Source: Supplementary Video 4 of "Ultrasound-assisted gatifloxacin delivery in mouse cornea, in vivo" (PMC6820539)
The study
The authors apply ultrasound to mouse corneas, then the antibiotic gatifloxacin, and use two-photon microscopy of the drug's intrinsic fluorescence to test whether ultrasound alters its distribution.

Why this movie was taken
It is the ultrasound-treated in vivo case, to be compared with an untreated one. The cornea of a live, anaesthetised Balb/c mouse received 1 MHz ultrasound (1.3 W/cm² for 5 min), then gatifloxacin 0.3% eye drops for 10 min, then a wash. It appears to be a depth scan of en-face planes, not a time-lapse: the methods give 2 µm steps, typically 310 × 310 µm per plane, 790 nm excitation. Scan direction is not stated, and some frames are repeated. The cornea is curved, so one plane can cut several depths. Signal at 455-680 nm is gatifloxacin plus tissue autofluorescence; 390-410 nm is second-harmonic signal from stromal collagen. The display colours are not defined; green is probably the former. No scale bar or clock.

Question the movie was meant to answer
How is fluorescence distributed across the cornea and with depth after ultrasound and gatifloxacin?

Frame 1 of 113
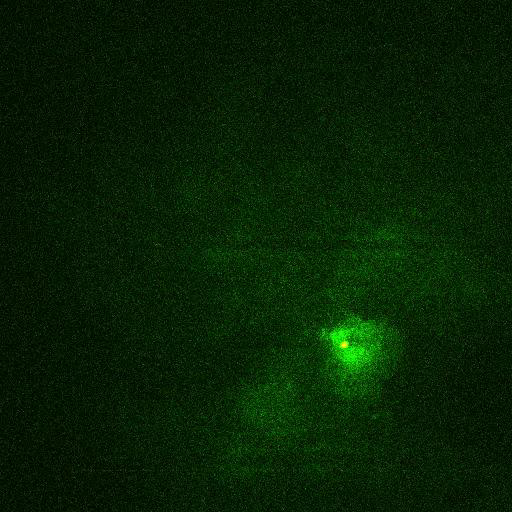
The mouse cornea is a layered, transparent barrier. A stratified epithelium of flat superficial cells, wing cells and basal cells covers a collagen stroma with sparse keratocytes, and an endothelium lines the inner face. Tight junctions between superficial cells normally restrict the passage of drugs from the tear film, while the stroma is a more open, watery route. Gatifloxacin must therefore cross or enter the epithelium before reaching deeper tissue. Ultrasound could loosen that barrier, perhaps by cavitation or mechanical stress on surface cells, and the drug's own fluorescence offers a way to look for it at each depth, although cellular autofluorescence adds to the signal.

In this opening plane, almost no tissue emits strongly. One patch, roughly 40 µm across if the field is the typical 310 µm, stands out against a faint haze. The plane probably just grazes the domed corneal surface, and the patch's size would suit a superficial epithelial cell or a small cluster, possibly carrying drug. A detached cell or tear-film residue is also possible, as no clear cell border or nucleus identifies it. A compact spot about 5 µm across within it reaches the top of the intensity scale, but is unidentified. The display appears to show one intensity-coded signal and no separate collagen channel, so layers must be told apart by their cells and order, and this single plane cannot show whether ultrasound changed drug entry.

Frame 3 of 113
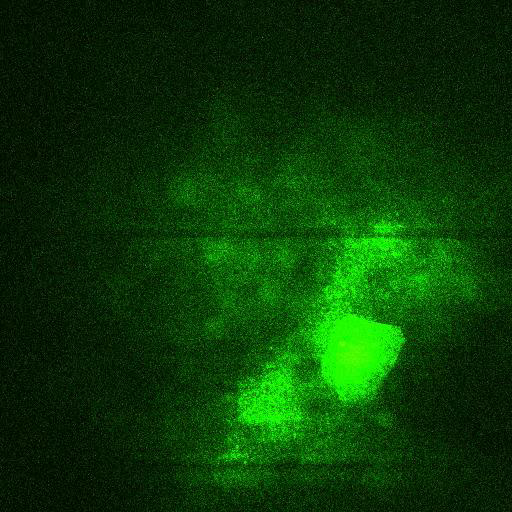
The outermost epithelial cells are now coming into the plane, and they differ sharply in fluorescence. The isolated patch resolves into a polygonal, straight-edged body about 50 µm across, which favours a single flat superficial cell over tear-film residue. Its near-saturated signal hides any nucleus. The compact spot nearly disappears into it, so that spot may have lain at or above the cell's upper face. A dimmer neighbour and a band of tissue beside it also brighten, while the surrounding surface stays faint.

Because these are successive depths, the brightening reflects tissue entering focus, not drug accumulating over time. If the signal is mostly gatifloxacin, one cell probably holds far more than its neighbours. Surface cells nearing shedding can have leaky membranes, and ultrasound might permeabilise some cells, but strong autofluorescence in a dying cell, or a slightly different height on the curved surface, could also contribute. The spread across the dome suggests the scan is heading inward.

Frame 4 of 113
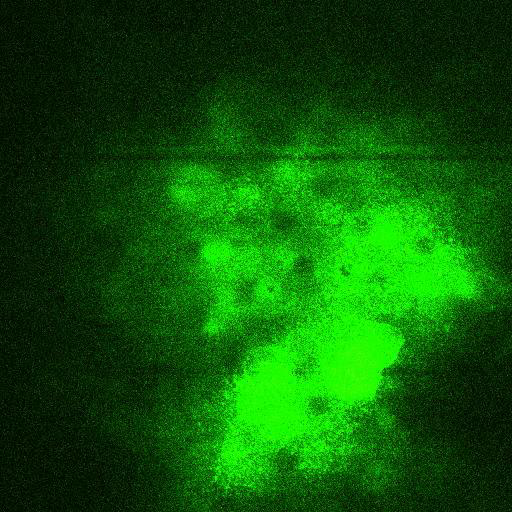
The scan is now cutting through a broader sheet of superficial epithelium, and many cells share the strong fluorescence. The dimmer neighbour has brightened greatly and merges with the first polygonal cell, while a second group across a fainter strip brightens over tens of micrometres. Much of the earlier contrast therefore came from the first cell sitting slightly higher on the dome. It still emits most strongly, however, and near the top of the intensity scale the neighbour remains below it, so some real difference between cells probably remains. More drug in that cell, or stronger autofluorescence, would explain this.

Dark, roundish gaps, many about 10-15 µm across, appear within the bright tissue. Their size suits nuclei, which would fit drug and autofluorescence (NAD(P)H, flavins) lying mainly in the cytoplasm, though smaller gaps could be vacuoles or surface pits. The first cell's sharp outer edge still borders faint tissue, so that neighbour either lies deeper on the curve or is less loaded. An ultrasound effect cannot be separated from ordinary uptake here.

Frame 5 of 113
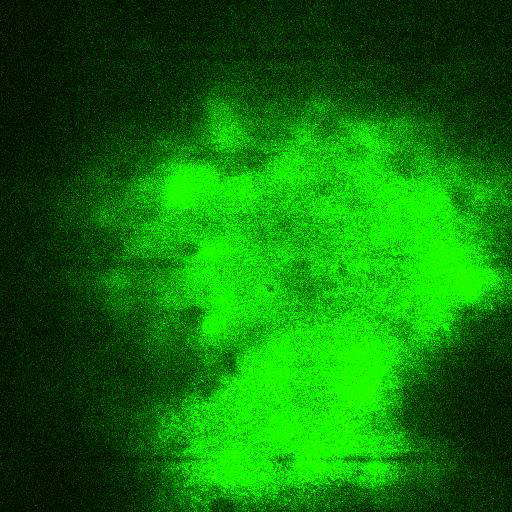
The plane is cutting deeper into the dome, and the superficial epithelial sheet now begins to separate from what lies beneath it. The strongest fluorescence has spread outward, with new cells saturating along the flanks, while part of the central tissue stays only moderate or has dimmed slightly. A curved, strongly fluorescent surface layer over a dimmer one would give this pattern, and it supports an inward scan. The central tissue may be the lower part of the superficial cells or the first wing cells. If the signal is largely gatifloxacin, it is probably most concentrated near the surface, although superficial cells may also be more autofluorescent.

The first polygonal cell loses its crisp outline, as if the plane were leaving its upper face. Several dark gaps have filled in, which suits thin, flattened nuclei or shallow surface pits better than tall nuclei. Tissue beside that cell remains faint, so it either curves away steeply or holds less drug.

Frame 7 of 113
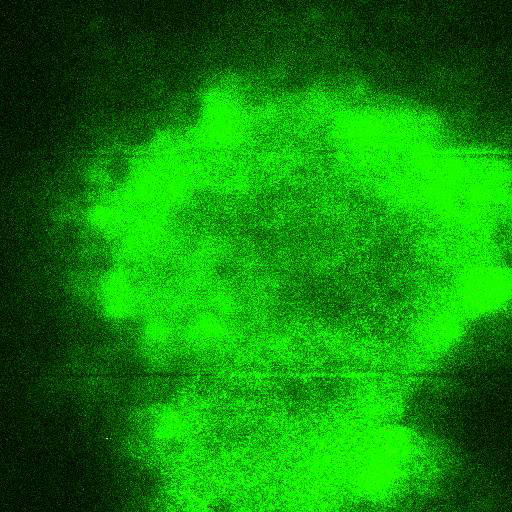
The epithelium now separates into a strongly fluorescent outer shell and a dimmer interior. The dome's centre has dropped from near saturation to moderate, while the strongest signal has moved outward into a broken ring, with flank cells that were faint two frames ago now saturated. A plane sinking through a curved surface layer would do exactly this, so the inward scan is now well supported. The centre is probably lower superficial or wing cells, though its fine mottling resolves no borders or nuclei.

Light loss over a few micrometres of clear epithelium should be small, so the dimming probably reflects less fluorophore below. If much of it is gatifloxacin, the drug is concentrated in the surface cells, as expected where tight junctions slow its passage inward, even after ultrasound. The ring's clumps, about 20-30 µm across, suggest uneven loading between cells, but uneven height could mimic this. The notch beside the lower lobe stays faint even at this depth, which suits a surface dip or poorly loaded cells.

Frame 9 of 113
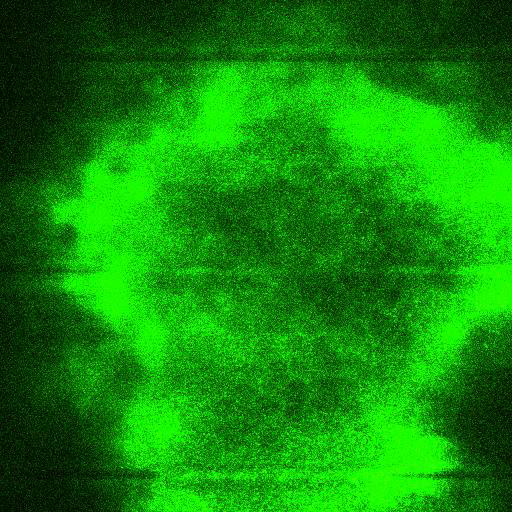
The strongly fluorescent surface layer is proving to be thin. On the upper-left flank, cells saturated two frames ago have faded to moderate, while tissue 15-20 µm farther out now saturates, and the dim interior has widened and extends between the lower lobes. For a plane sinking 2 µm at a time through a dome, an outward shift of this size is expected. Followed in depth at fixed points across the field, the layer's width at half height is about 8 µm, optical blur included. That suits a few layers of flat superficial cells, perhaps with the uppermost wing cells, holding most of the drug or autofluorescence, while the wing cells beneath hold less.

In the outer flank, a dark spot about 12 µm across, formerly at the margin, is now enclosed by strong fluorescence. A nucleus within labelled cytoplasm fits, though a surface pit remains possible. The faint notch persists, perhaps a dip or poorly loaded cells. Breathing or heartbeat probably causes the streaks, so fine outlines are uncertain.

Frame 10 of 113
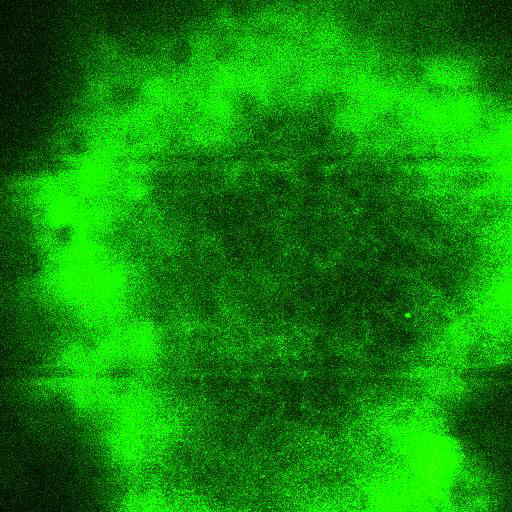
The superficial epithelium is being cut farther down its slope, and the tissue it leaves behind stays dim, so the thin, strongly fluorescent shell still holds. On the left flank the shell moves outward by roughly 15-35 µm, the upper arc closes across a former gap, and the dim interior, probably wing cells, widens.

The recess above the lower-left lobe fills with strongly fluorescent tissue. Those cells therefore lay lower on the surface and were not poorly loaded, whereas the recess on the opposite flank stays faint and its saturated neighbour barely moves, as a steeper local slope would produce.

The dark spot enclosed earlier has largely filled, while another, about 10 µm across, has passed from the margin into bright tissue. Such shallow gaps suit surface pits or flattened nuclei. A new 2-4 µm speck in the interior could be a loaded vesicle, debris or noise. Uptake caused by ultrasound remains inseparable from ordinary uptake.

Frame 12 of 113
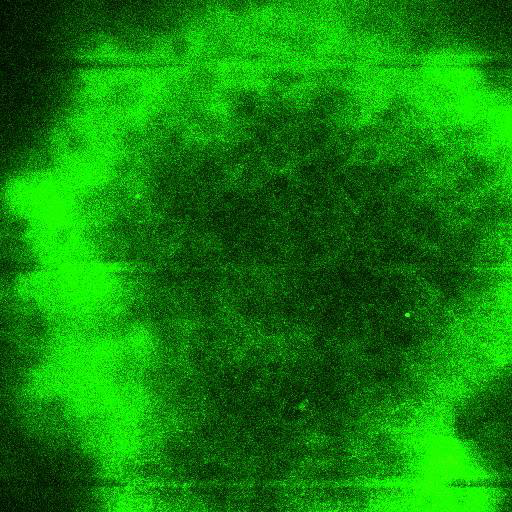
The plane is leaving the superficial cells over more of the dome and entering the dimmer cells beneath, probably wing cells. The strongly fluorescent shell moves about 10-15 µm outward along the upper-left flank, and the inner part of the upper arc fades to moderate. If much of the signal is gatifloxacin, it still falls steeply just below the surface.

The interior now shows a faint mottled texture, with a few dark centres about 8-12 µm across, one rimmed by brighter tissue near the upper-right arc. This suggests nuclei surrounded by drug- or NAD(P)H-bearing cytoplasm, though continuous cell borders remain unresolved.

The earlier speck persists in the same place, which argues against random noise; two fainter specks have appeared elsewhere. They could be loaded vesicles, lysosomes or debris, and nothing here identifies the compartment. The flank's small dark spot has nearly filled, again favouring a shallow pit or flat nucleus.

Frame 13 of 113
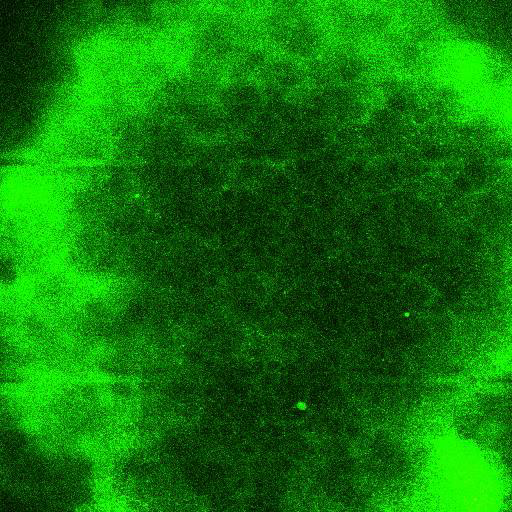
The scan passes through the lower part of the superficial layer on the lower-left flank. There, the cells' strong fluorescence shifts outward by roughly 15-25 µm and breaks from a nearly solid lobe into moderate tissue with dark spots about 10 µm across. Those spots could be nuclei within drug- or NAD(P)H-bearing cytoplasm, or gaps where dimmer wing cells begin. The interior keeps its low signal, so the steep fall below the surface persists.

On the opposite flank, the faint notch partly fills as its saturated neighbour moves outward. This favours a dip in the surface over poorly loaded cells.

One interior speck has sharpened into a bright body about 5 µm across, probably because its centre lies nearer this plane. The other two hold their lateral positions, so they may be small bodies blurred in depth or vertical structures cut crosswise. Intraepithelial nerve endings rise this way in other corneas, but vesicles or debris fit equally well. The rimmed dark centre noted earlier is no longer distinct, leaving its identity as a nucleus uncertain.

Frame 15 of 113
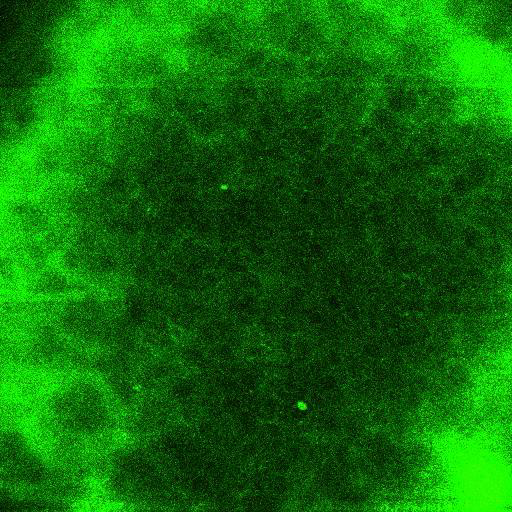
The plane sinks further through the superficial layer, exposing more of the dimmer, probably wing-cell, tissue. On the left flank, cells that saturated two frames ago fade to moderate and show dark spots about 8-12 µm across, possibly nuclei in drug- or NAD(P)H-bearing cytoplasm. The shell shifts outward there, so the steep fall in fluorescence below the surface persists.

On the lower-left flank, a dim area about 35 µm across is now ringed by brighter tissue. This is too wide for a nucleus. A small bump in the surface layer, cut open to reveal dimmer cells beneath, fits better, though one poorly loaded cell is possible. The opposite notch keeps filling, again favouring a dip.

Two of the three interior specks have gone and others have appeared, which weakens my suggestion of vertical nerve endings for those two. They are probably vesicles or debris. The roughly 5 µm body persists in place, so it either extends deeper or is blurred in depth.

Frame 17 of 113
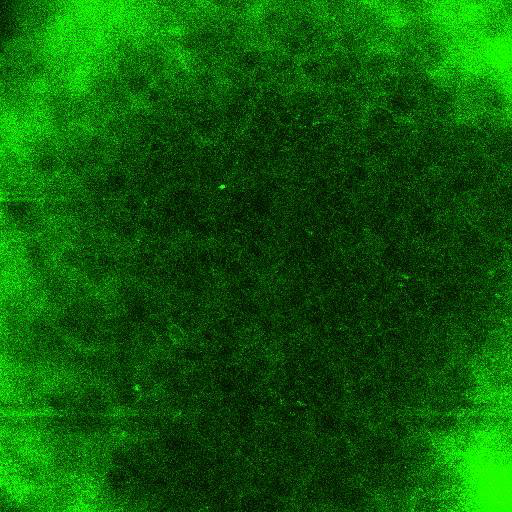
The plane has now passed below most of the superficial layer on the left flank and into cells that are probably wing cells. The strongly fluorescent band there fades to moderate, while the faint tissue outside it, toward the upper-left edge, brightens as the shell is cut farther down the slope. The newly cut shell rarely saturates, perhaps because those cells hold less drug or because detection weakens near the field edge.

The exposed flank shows more separate dark spots, about 8-10 µm across, which fits wing-cell nuclei within drug- or NAD(P)H-bearing cytoplasm, though borders remain unresolved.

The ring around the 35 µm dim area has opened, and the formerly dark tissue outside it has filled. This favours a surface bump over one poorly loaded cell.

The roughly 5 µm body has almost vanished, so it was compact in depth, more like a vesicle or debris than a rising nerve ending. A smaller speck persists elsewhere, unidentified.

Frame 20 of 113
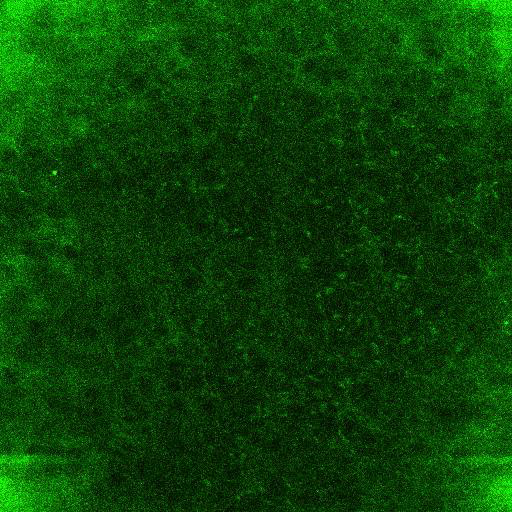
The superficial epithelium has now almost left the field, and the plane lies mostly within dimmer cells, probably wing cells. The saturated lobe on the lower-right flank shrinks and fades over the interval, and strong fluorescence remains mainly in the four corners. The surface layer crossed the centre nine to ten distinct planes ago, which at 2 µm steps places the centre roughly 20 µm below the apex, still within a typical mouse epithelium.

These cells gain finer structure: grains and short arcs of about 2-5 µm appear, mainly right of centre, some beside or partly around dark spots about 8-10 µm across. This strengthens the reading of nuclei surrounded by fluorescent cytoplasm. The grains could be mitochondria-rich cytoplasm, drug-loaded lysosomes or pieces of cell border. Their patchiness may reflect cell differences or a slight tilt in depth.

The bright interior speck has vanished while another sharpens on the left flank, favouring separate compact bodies. Any drug here is much less abundant than at the surface, or masked by autofluorescence.

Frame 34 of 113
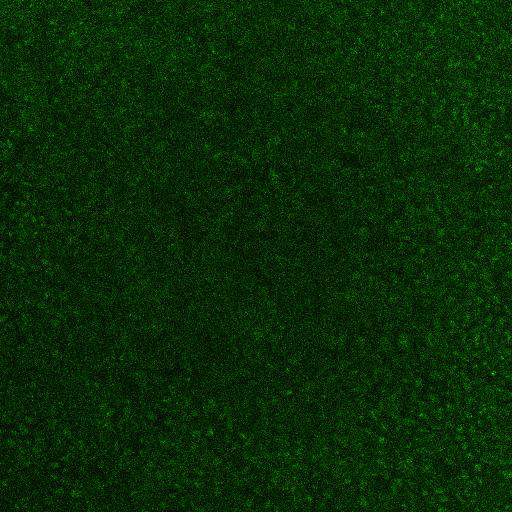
The scan leaves the superficial epithelium entirely and passes through a deeper, still dim cell layer, probably the lower wing or basal cells. The corner remnants of the surface shell fade away, with no second strong layer beneath. Any gatifloxacin at these depths is therefore either much scarcer or hard to tell from autofluorescence. Earlier imaging of mouse corneas given gatifloxacin without ultrasound also found basal signal only slightly above autofluorescence after 10 minutes [PMC4853790].

Grains about 3-5 µm across, spaced roughly 8-10 µm apart, first multiply right of centre, then spread outward. They are sharpest at the centre about 27 µm below the surface layer, then persist mainly on the right and lower flanks and faintly at the left edge, while the centre loses them. A thin layer curved like the dome would do this, supporting tilt or depth over cell-to-cell differences for the earlier patchiness. The spacing suits basal cells, and each grain could be a cap of mitochondria-rich cytoplasm (NAD(P)H, flavins), although drug-loaded lysosomes remain possible.

The smoother centre may be lower basal cells or tissue near the basement membrane, but weak signal could also hide structure.

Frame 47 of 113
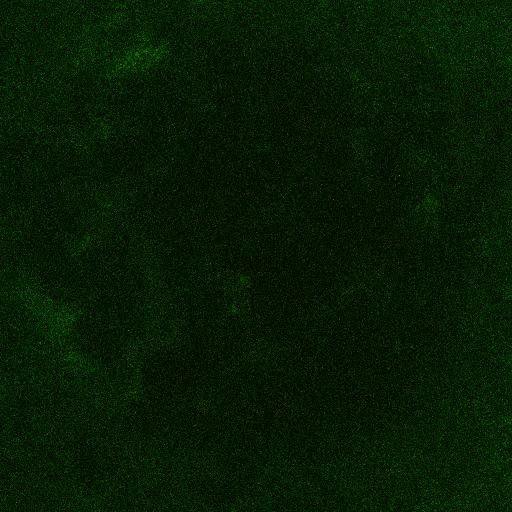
The scan is probably leaving the epithelium and entering the anterior stroma, centre first. The grainy layer retreats to the corners and fades, leaving a smooth zone that then gives way to a darker area, which opens near the centre and widens. The signal falls to about half its former level some 45-50 µm below the surface layer, a likely depth for the base of a mouse epithelium. The grains were sharpest about 20 µm above this boundary, so they lay in the upper part of the basal cells or the lowest wing cells, and the smooth zone is probably the lower basal cytoplasm.

Broad strands and islands roughly 25-45 µm long, some branched, stay fluorescent where the darker tissue opens, first near the centre and then farther out. They most probably are low points on an uneven underside of the basal epithelium, cut as ridges, perhaps because the eye is slightly flattened or swollen. Similar broad patches mark this boundary in the study's untreated cornea, so ultrasound is not needed to produce them. Blurred anterior keratocytes remain possible for some, and sub-basal nerves would be thinner and longer.

The dark matrix offers no sign of abundant drug here, although wash-out, dilution or weak detection could hide some.

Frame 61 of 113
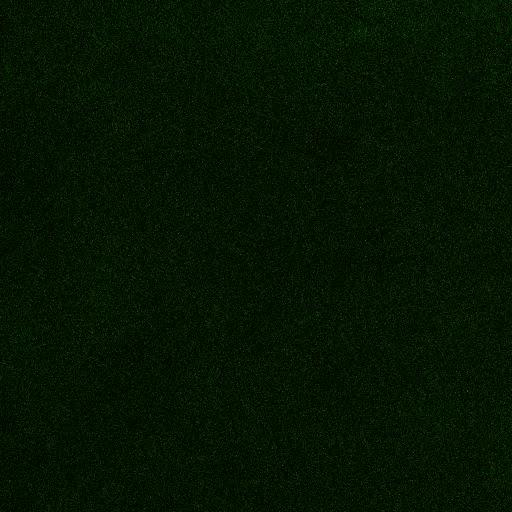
The scan now lies mostly in very weakly fluorescent tissue, probably stroma, where sparse cells sit in collagen that emits little in the drug's band. The broad left strand and the peripheral haze fade together, and both are nearly gone within a few planes, as the uneven underside of the basal epithelium would be.

Better keratocyte candidates appear afterwards as isolated, grainy clusters about 15-20 µm across, each at a different depth and gone within a few planes. Resident immune cells are also possible. A spot about 3 µm across at the former strand's edge sharpens and then vanishes, as a vesicle, lysosome or pigment granule would.

The current plane is almost featureless, so the stromal identity rests on its sparse cells and its place beneath the epithelium. Any gatifloxacin in the matrix is too scarce to separate from autofluorescence here, as was also found without ultrasound 10 to 15 minutes after gatifloxacin drops [PMC4853790]. Wash-out, dilution and depth-related signal loss could hide some.

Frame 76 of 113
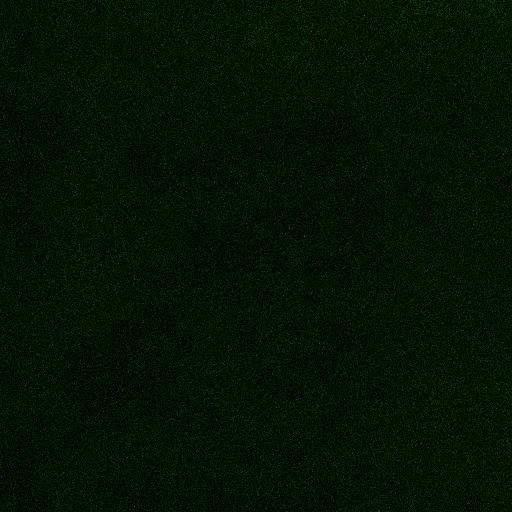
The scan continues through very weakly fluorescent tissue, probably stroma, where only scattered cells rise above the background. Two faint grainy bodies, each about 15-20 µm long and some 65 µm apart, come into one plane partway through the interval. One spans two distinct planes and the other three, so at 2 µm steps each is only about 4-6 µm thick. Flat, sparsely placed bodies fit keratocytes lying between collagen lamellae, which supports my earlier candidates, although resident immune cells remain possible. Their signal could come from NAD(P)H in cytoplasm, retained gatifloxacin or both.

The surrounding tissue stays dark but not quite uniform. A dimmer patch some 60-70 µm across, toward the lower left, keeps its place through many planes. It is probably a shadow cast by the uneven epithelium above, since stromal cells or lamellae would change within a few micrometres. Drug in the matrix, if present, cannot be separated from autofluorescence, and ultrasound has produced no visible deep reservoir here, but signal loss with depth could hide one. No continuous cell mosaic appears either, so nothing suggests that the scan has reached the endothelium.

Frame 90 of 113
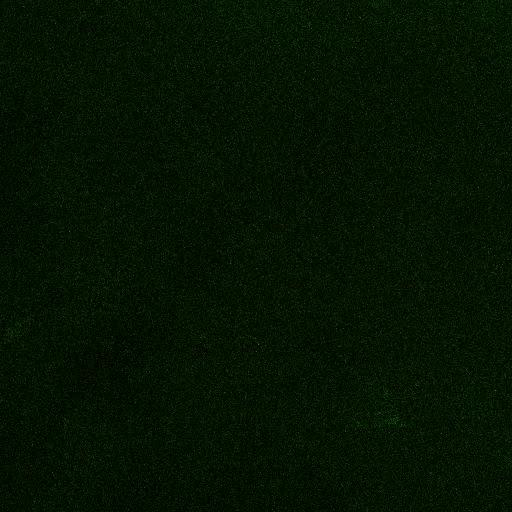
The scan remains in very weakly fluorescent tissue, probably stroma, with scattered cells as its only clear sources of signal. The tissue stays almost blank at first, then a very faint patch shows briefly in the upper left. By the current plane that patch is gone and two other bodies have appeared: a grainy one about 25-30 µm across with a brighter core on the lower right, and a smaller one at the left edge, some 230 µm away. Their wide spacing and appearance at different depths again suit keratocytes between collagen lamellae, though immune cells remain possible. Eye movement may have cut the larger body's flat lower border.

Because these cells still register, depth-related signal loss is not complete, which makes an abundant drug reservoir in the surrounding matrix less likely. Their signal could be NAD(P)H, retained gatifloxacin or both. The dim lower-left patch still holds its position, as a shadow from above would. No endothelial mosaic appears, so the layer remains inferred from its cells and its place in the sequence.

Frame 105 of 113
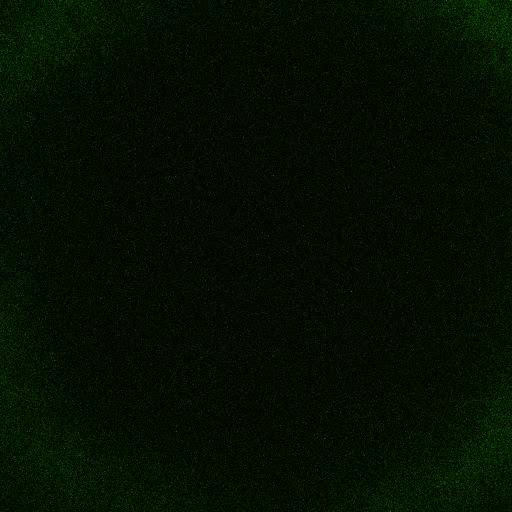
The scan has probably crossed the corneal endothelium and is entering the aqueous humour, centre first. A faint layer emerges near the middle of the field, then opens into a ring whose dark core widens from roughly 95 to 295 µm over four 2 µm steps. A dome about 1.2-1.4 mm in radius would give this widening, and the layer measures about 5 µm thick, optical blur included. It meets the centre some 110 µm below the superficial epithelium, close to the mouse cornea's thickness of about 100 µm [PMC4853790]. All of this suits the endothelium, although no hexagonal mosaic is resolved and Descemet's membrane or posterior stroma could contribute. Endothelial cells are rich in mitochondria that power their ion pumps, so NAD(P)H or flavins could supply the glow, alone or with gatifloxacin.

This curved inner boundary strongly supports the stromal identity of the tissue above. The core is darker than that tissue, so the stroma emits weakly, from autofluorescence, drug or both. The aqueous shows no detectable drug, though low concentrations could be missed.

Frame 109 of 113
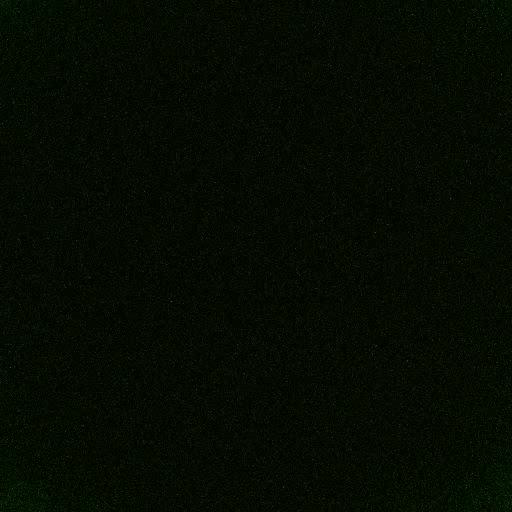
The plane has now dropped almost wholly into what is probably aqueous humour, and the cornea's inner lining is leaving the field. The faint ring attributed to endothelium retreats into the four corners, then fades until only traces remain, mainly in the lower-left and lower-right corners. For a dome of about 1.4 mm radius, moving that boundary from the earlier 295 µm core to the corners takes roughly 10 µm of further descent. About 6 µm has passed here, so lingering corner traces are expected. This supports one thin, curved layer over a gradual loss of signal with depth. The lower corners persisting longest suggests a slight tilt or an off-centre apex.

Below the boundary the fluid is uniformly dark, with no cells or drug-like signal. Gatifloxacin may still have crossed the endothelium, but it would be diluted in the aqueous and could lie below detection. The movie therefore shows no deep reservoir after ultrasound, and only comparison with an untreated scan can say whether treatment changed entry.

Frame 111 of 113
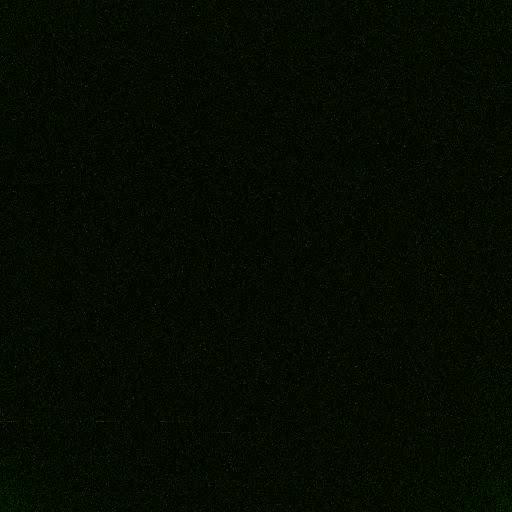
The system is essentially unchanged: the plane still lies almost wholly in what is probably aqueous humour, and only traces of the cornea's inner lining remain. The faint glow attributed to endothelium persists in the lower corners, even weaker than before, with barely detectable remnants in the upper ones. A domed layer leaving the field should survive longest at the corners, so this agrees with the earlier reading, although out-of-focus signal could contribute.

No cell or drug-rich compartment appears in the fluid. The brief dashes along single scan lines at lower left are probably detector noise or a scan disturbance, as a cell would span several lines. The remaining signal is close to the noise, so gatifloxacin diluted in the aqueous could go unseen. The scan therefore ends much as it began to suggest: strong fluorescence confined to the superficial epithelium, with no visible deep reservoir after ultrasound.

